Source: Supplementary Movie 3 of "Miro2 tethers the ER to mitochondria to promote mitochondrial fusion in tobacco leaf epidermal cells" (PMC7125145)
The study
The authors examine the physical relationship between mitochondria and the endoplasmic reticulum (ER) in living tobacco leaf epidermal cells, and test what the Arabidopsis GTPase Miro2 does to mitochondrial shape, movement and relationship with the ER.

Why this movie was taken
It is one of the optical tweezer examples made with the two organelle markers; the caption mentions no Miro2 construct. A focused laser (1090 nm, 40 mW) traps one mitochondrion. An automated routine then moves the microscope stage 6 µm at 6 µm/s, so the trapped organelle is displaced relative to the rest of the cell, and the surroundings may shift across the image. Cells were treated with latrunculin b, which depolymerises actin, to inhibit the organelles' own movement. Two-colour TIRF microscopy: green is a mitochondrial inner membrane marker, magenta an ER lumen marker, both transiently expressed. Single panel, 11 frames, 0.1 s apart, with a printed clock from 0.0 to 1.0 s, time 0 being the start of stage movement. Scale bar 5 µm.

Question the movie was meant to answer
When a mitochondrion is moved by the trap, how does the nearby ER behave relative to it?

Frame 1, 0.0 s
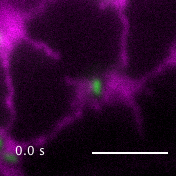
The cortical ER of this leaf epidermal cell forms a continuous membrane network in the thin cytoplasm beneath the plasma membrane, and a single mitochondrion sits within it. The ER lumen marker shows narrow tubules converging on a broader, sheet-like patch. The inner membrane marker shows a short, oval mitochondrion, about 1 µm long, lodged in this patch, with ER on both sides and weaker lumen signal where it lies, probably because the organelle displaces or indents the ER. Other mitochondria also lie against ER at the cell region near the clock.

In untreated plant cells, myosin motors on actin drive most movement of both organelles, so travelling together could simply reflect shared streaming. Latrunculin b removes most of that drive, and the trap supplies a force on the mitochondrion instead. If the two are physically linked, nearby ER should follow, stretch or recoil; if they are merely neighbours, the mitochondrion should slip free. Closeness at this resolution cannot distinguish these, and viscous drag or entanglement could also pull ER along.

At time zero the system is at its starting point, with no visible strain around the mitochondrion. One tubule from the bright ER mass ends short of the patch, facing a small projection from it; each may be a free end, or the tubule may dip out of the TIRF field between them.

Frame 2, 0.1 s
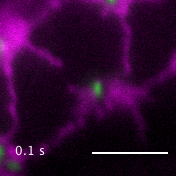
The trapped mitochondrion has begun to move relative to its own cell, and the ER edge in front of it is starting to give. The ER network, including the bright mass, the tubules and the untrapped mitochondria near the clock, has shifted together by about 0.5 µm, close to the 0.6 µm expected from the stage, whereas the trapped organelle has shifted only about 0.15 µm. Within the cell it has therefore been pulled roughly 0.4 µm toward the edge of the ER patch that faces the large ER-free mesh.

Its small shift with the cell shows that the hold is not rigid: cytoplasmic drag, ER crowding or a tether probably pulls it slightly off the trap centre, and these cannot yet be separated. The rest of the patch and its tubules have travelled with the cell and keep their shape, but the patch margin over the mitochondrion's leading end bulges faintly into the mesh, by about 0.3 µm. The organelle may be pushing membrane ahead of it or carrying membrane attached to it. Lumen signal still flanks it, and this displacement, less than its own length, is too small to distinguish slipping from a link.

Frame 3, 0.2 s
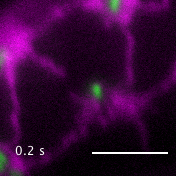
The mitochondrion is now pushing out through the margin of the ER patch, and the ER beside it is deforming with it while most of the patch stays with the cell. Over this interval the ER and the untrapped mitochondria move together by roughly 0.6 µm, but the trapped organelle shifts only about 0.1 µm. Its displacement within the cell now totals about 0.9 µm, close to its own length. Its leading end has passed the patch's original outline, yet a faint rim of lumen signal still caps it there, about 0.6 µm beyond where the margin began. Its trailing end still meets lumen signal at the edge of the smaller ER lobe.

The patch keeps its overall shape, so the strain is local. ER in front of the organelle suggests that it is pushing or carrying a thin membrane cover rather than sliding out cleanly; attachment and simple crowding in the pocket could both do this. The weak-signal cleft between the two ER lobes was already present behind the mitochondrion at the start and persists, so it is not a track left by the movement.

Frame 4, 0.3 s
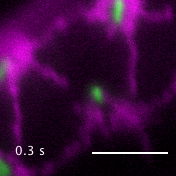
The trapped mitochondrion has moved mostly beyond the original outline of the ER patch, and the ER beside it is following. The bright ER mass, its free-ended tubule and the untrapped mitochondria move on with the cell by about 0.7 µm, while the trapped organelle shifts only about 0.2 µm, bringing its displacement within the cell to roughly 1.4 µm. Faint lumen signal from both lobes now extends about 1 µm past the old margin, most clearly along the flank toward the larger lobe, and partly encloses the organelle.

If the two were only neighbours, a clean gap should be opening here. Instead a local cone of ER is being drawn out, probably from an attachment at the mitochondrion's side or rear, although membrane pressed around it or viscous entrainment could look similar. The mitochondrion now sits about 0.5 µm off its starting place in the trap, in the direction of the cell's motion, as expected if resistance has grown while the ER is deformed; faster stage movement may add some drag. The rest of the network keeps its shape, so any pull remains local.

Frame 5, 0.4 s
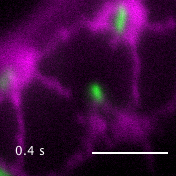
The trapped mitochondrion is now outside the body of the ER patch, and ER lumen trails behind it, which favours a local attachment over simple proximity. The bright ER mass, free-ended tubule and untrapped mitochondria travel about 0.7 µm with the cell, while the trapped organelle moves roughly 0.1 µm the opposite way, bringing its displacement within the cell to about 2.2 µm. Faint lumen signal from both lobes forms a cone that reaches the organelle's trailing end, about 1.2 µm beyond the original patch margin. No lumen signal remains ahead of the mitochondrion or over its front half, so it is slipping out of the ER that partly enclosed it.

ER membrane is fluid and can be drawn out from a small contact, so the patch can stay behind while the link lengthens. Entrained ER remains possible.

The backward step comes although the cell is moving at least as fast as before, so the resistance has eased rather than the stage slowed. The mitochondrion has probably left the crowded pocket, or the ER around it has yielded.

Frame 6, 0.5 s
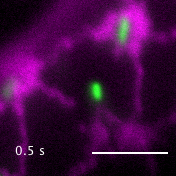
The ER drawn out behind the trapped mitochondrion is near its greatest extension and has begun to fall behind. The bright ER mass, the free-ended tubule and the untrapped mitochondria travel another 0.7 µm or so with the cell, while the trapped organelle barely moves, so its displacement within the cell reaches roughly 3.0 µm. Faint lumen strands from both lobes of the patch converge just behind the mitochondrion's trailing end, the one to the larger lobe being more distinct than before.

Within the cell, this meeting point has advanced only about 0.2 µm while the mitochondrion has gone another 0.8 µm. A gap of about 0.3 µm, at the limit of resolution, now separates the lumen signal from the organelle. The strands narrowing toward a point behind it still fit membrane pulled out through a small attachment, with lumen supplied by the lobes. That link is now either too thin to resolve or failing, and entrained ER that is starting to lag would look similar. The mitochondrion stays steady, so the trap is overcoming any pull from it.

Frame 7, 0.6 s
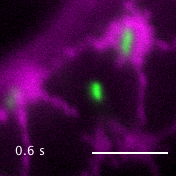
The ER drawn toward the trapped mitochondrion is now recoiling, so the connection has probably given way. The surrounding ER and untrapped mitochondria travel another 0.65 µm or so with the cell while the trapped organelle stays put, bringing its displacement within the cell to about 3.7 µm. The place where strands from the two lobes converge has moved about 1 µm in the same time, roughly 0.4 µm farther than the cell, while other margins of the patch keep their place. Its lumen signal is fainter and broader, and a gap of about 1.3 µm has opened behind the mitochondrion.

Retraction into the patch, rather than simple carriage with it, suggests that the drawn-out membrane was under tension that has been released. This fits an attachment that stretched and let go, though deformed ER would also pull back once an entraining flow had passed. A very narrow tubule could persist, holding too little lumen marker to detect or lying outside the TIRF field. The mitochondrion does not jump, but a firm trap could mask a small release.

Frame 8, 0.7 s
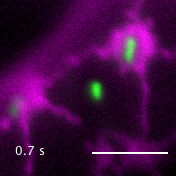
The ER has probably let go of the trapped mitochondrion and is settling back toward its patch. The surrounding ER and untrapped mitochondria move about 0.6 µm with the cell while the trapped organelle holds still, so its displacement within the cell reaches about 4.3 µm. The gap behind it widens to about 2.2 µm, and no lumen signal is visible across it. The strands from the two lobes now meet in a low, faint arch, whose crest has retreated about another 0.3 µm relative to the lobes, as expected if drawn-out membrane is relaxing. The retreat is spread over tenths of a second rather than instantaneous, probably because membrane flows back against viscous resistance. A very thin tubule could still persist.

A long mitochondrion enclosed in the ER mass on the far side of the mesh offers an untrapped comparison: it and its ER travel together, with no obvious separation. That shows the gap comes from the trap's pull rather than from general ER disruption, but shared motion alone does not prove tethering there.

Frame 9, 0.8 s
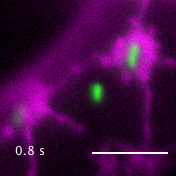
The trapped mitochondrion is now crossing the ER-free mesh with no visible ER attached, while the patch it left continues to travel with the cell. The bright ER mass, the free-ended tubule and the untrapped mitochondria move about 0.55 µm, and the trapped organelle shifts only about 0.1 µm the same way. Its displacement within the cell is therefore about 4.8 µm. That small shift is too slight to read as a pull from a remaining tether.

The gap to the patch widens to roughly 2.7 µm. The faint arch between the lobes has settled a little farther toward them, by only about 0.1 µm, so the drawn-out membrane has nearly finished relaxing. An earlier link that stretched and then failed still fits, but entrained ER that fell behind does too.

The untrapped mitochondrion stays enclosed as its surrounding ER mass approaches the trapped one. No ER strand reaches across to the trapped organelle, and roughly 1 µm still separates it from the nearest clear ER, so no new association is visible.

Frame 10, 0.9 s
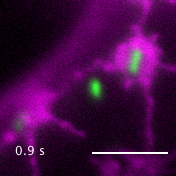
The stage is slowing and the trapped mitochondrion is settling deeper into the trap, so drag on it is probably falling. The surrounding ER and untrapped mitochondria travel only about 0.4 µm with the cell, while the trapped organelle moves roughly 0.25 µm the opposite way and tilts slightly, bringing its displacement within the cell to about 5.3 µm. Cytoplasm streaming past more slowly would let it return toward the trap centre; release of an unseen, very thin tether could look similar.

Either way, a strong pull from the old patch is unlikely, because that would draw the mitochondrion with the cell. The gap to that patch is now more than 3 µm, with no lumen signal across it.

The ER on the far side is closing in, its nearest faint arm now only about 0.5-1 µm from the trapped mitochondrion. Neither that arm nor the larger mass bends toward it, so proximity has not yet produced a visible association.

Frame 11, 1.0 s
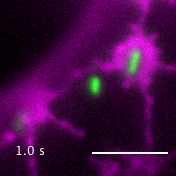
The stage has stopped, and the trapped mitochondrion is making its final settling move toward the trap centre as cytoplasmic drag disappears. The ER and untrapped mitochondria no longer advance and together slip back by less than 0.1 µm, while the trapped organelle moves another 0.2 µm or so away from its old patch and turns more upright. Its displacement within the cell is now roughly 5.4 µm. The cell itself moved about 5.3-5.4 µm, a little short of the programmed 6 µm, so the mitochondrion has been displaced by the full stage movement and nothing still attached is holding it back appreciably.

The old patch, almost 4 µm behind, shows no further recoil and no strand reaching toward the mitochondrion. ER that was drawn out to about 0.5 s and then retreated over the next few tenths of a second fits a local link that stretched and failed, but entrainment could also explain it, and a very thin tubule could remain undetected. The network was otherwise carried with the cell, keeping its form.

The far-side ER arm lies about 0.5 µm from the mitochondrion without bending toward it, so no new association is visible by the end.

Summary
The cortical ER is a fluid network of tubules and sheets, with mitochondria nestled against it. With actin depolymerised, the trap supplied the force separating one mitochondrion from its cell. At 0.0 s the organelle sat in a pocket of an ER patch. From 0.1 to 0.3 s the network moved with the cell while the mitochondrion pushed out through the patch margin, with a local bulge of ER around it, and was shifted up to about 0.5 µm from its starting place in the trap. At 0.4 s it slipped out of this ER, which trailed from its rear end as a cone fed by both lobes. At 0.5 s the cone reached its greatest extension, a little over 1 µm beyond the old margin, and a gap of about 0.3 µm appeared. From 0.6 to 0.8 s the drawn-out ER retreated toward the patch by roughly 0.8 µm, quickly at first and then more slowly, and the mitochondrion crossed an ER-free mesh with no visible ER attached. Its offset was largest at 0.3 s and fell at 0.4 s, although the cell was moving at its fastest, so drag set by speed alone does not explain it; resistance from the surrounding ER probably contributed. A smaller offset returned at 0.8 s without visible ER, so other resistance exists too. The final displacement was about 5.4 µm. Untrapped mitochondria stayed with their ER.

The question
Most of the nearby ER stayed with the cell. A small part followed the mitochondrion, then separated and recoiled. The movie shows clearly that the organelle can be pulled from its ER without dragging the patch along (0.0, 0.4, 0.6 and 1.0 s). The cone meeting its rear end at 0.4 s, and the retreat beyond the cell's own motion from 0.6 s, are the best evidence for a transient local link that came under tension and failed. In the companion trapping movie of the same preparation, an ER tubule is instead drawn out several micrometres and stays with the mitochondrion to the end, so a lasting link is visible with these markers when present. In Arabidopsis, trapped Golgi bodies can likewise draw ER along or detach from it (PMC5853478). Entrainment is not excluded, and a tubule too thin or too deep for TIRF could persist. One event cannot show how often such links fail.

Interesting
The two lobes of the ER patch are separated by a weak-signal cleft that is present from the start and remains after the mitochondrion leaves. The ER may be shaped around mitochondria, or something unlabelled may occupy the cleft. I am fairly sure the cleft persists, but not of its cause. Longer recording after release, with an ER membrane marker, would test refilling.

The ER tubule with an apparent free end keeps its length, about 2.5 µm, throughout, despite latrunculin. It may be anchored to the plasma membrane, or simply continue out of focus. I am fairly sure of its stability over this one second and unsure of anchoring. Three-dimensional imaging with a contact-site marker such as VAP27, or trapping the tip, would test this.

The trapped mitochondrion's marker signal roughly doubles from 0.0 to 0.5 s, as it leaves the patch, and then falls by about a quarter by 0.8 s. It may have moved closer to the coverslip and then slightly away, which changes TIRF signal; a change in the mitochondrion itself is unlikely this fast. My confidence in the cause is low. Repeated pulls with axial position measured would test it.

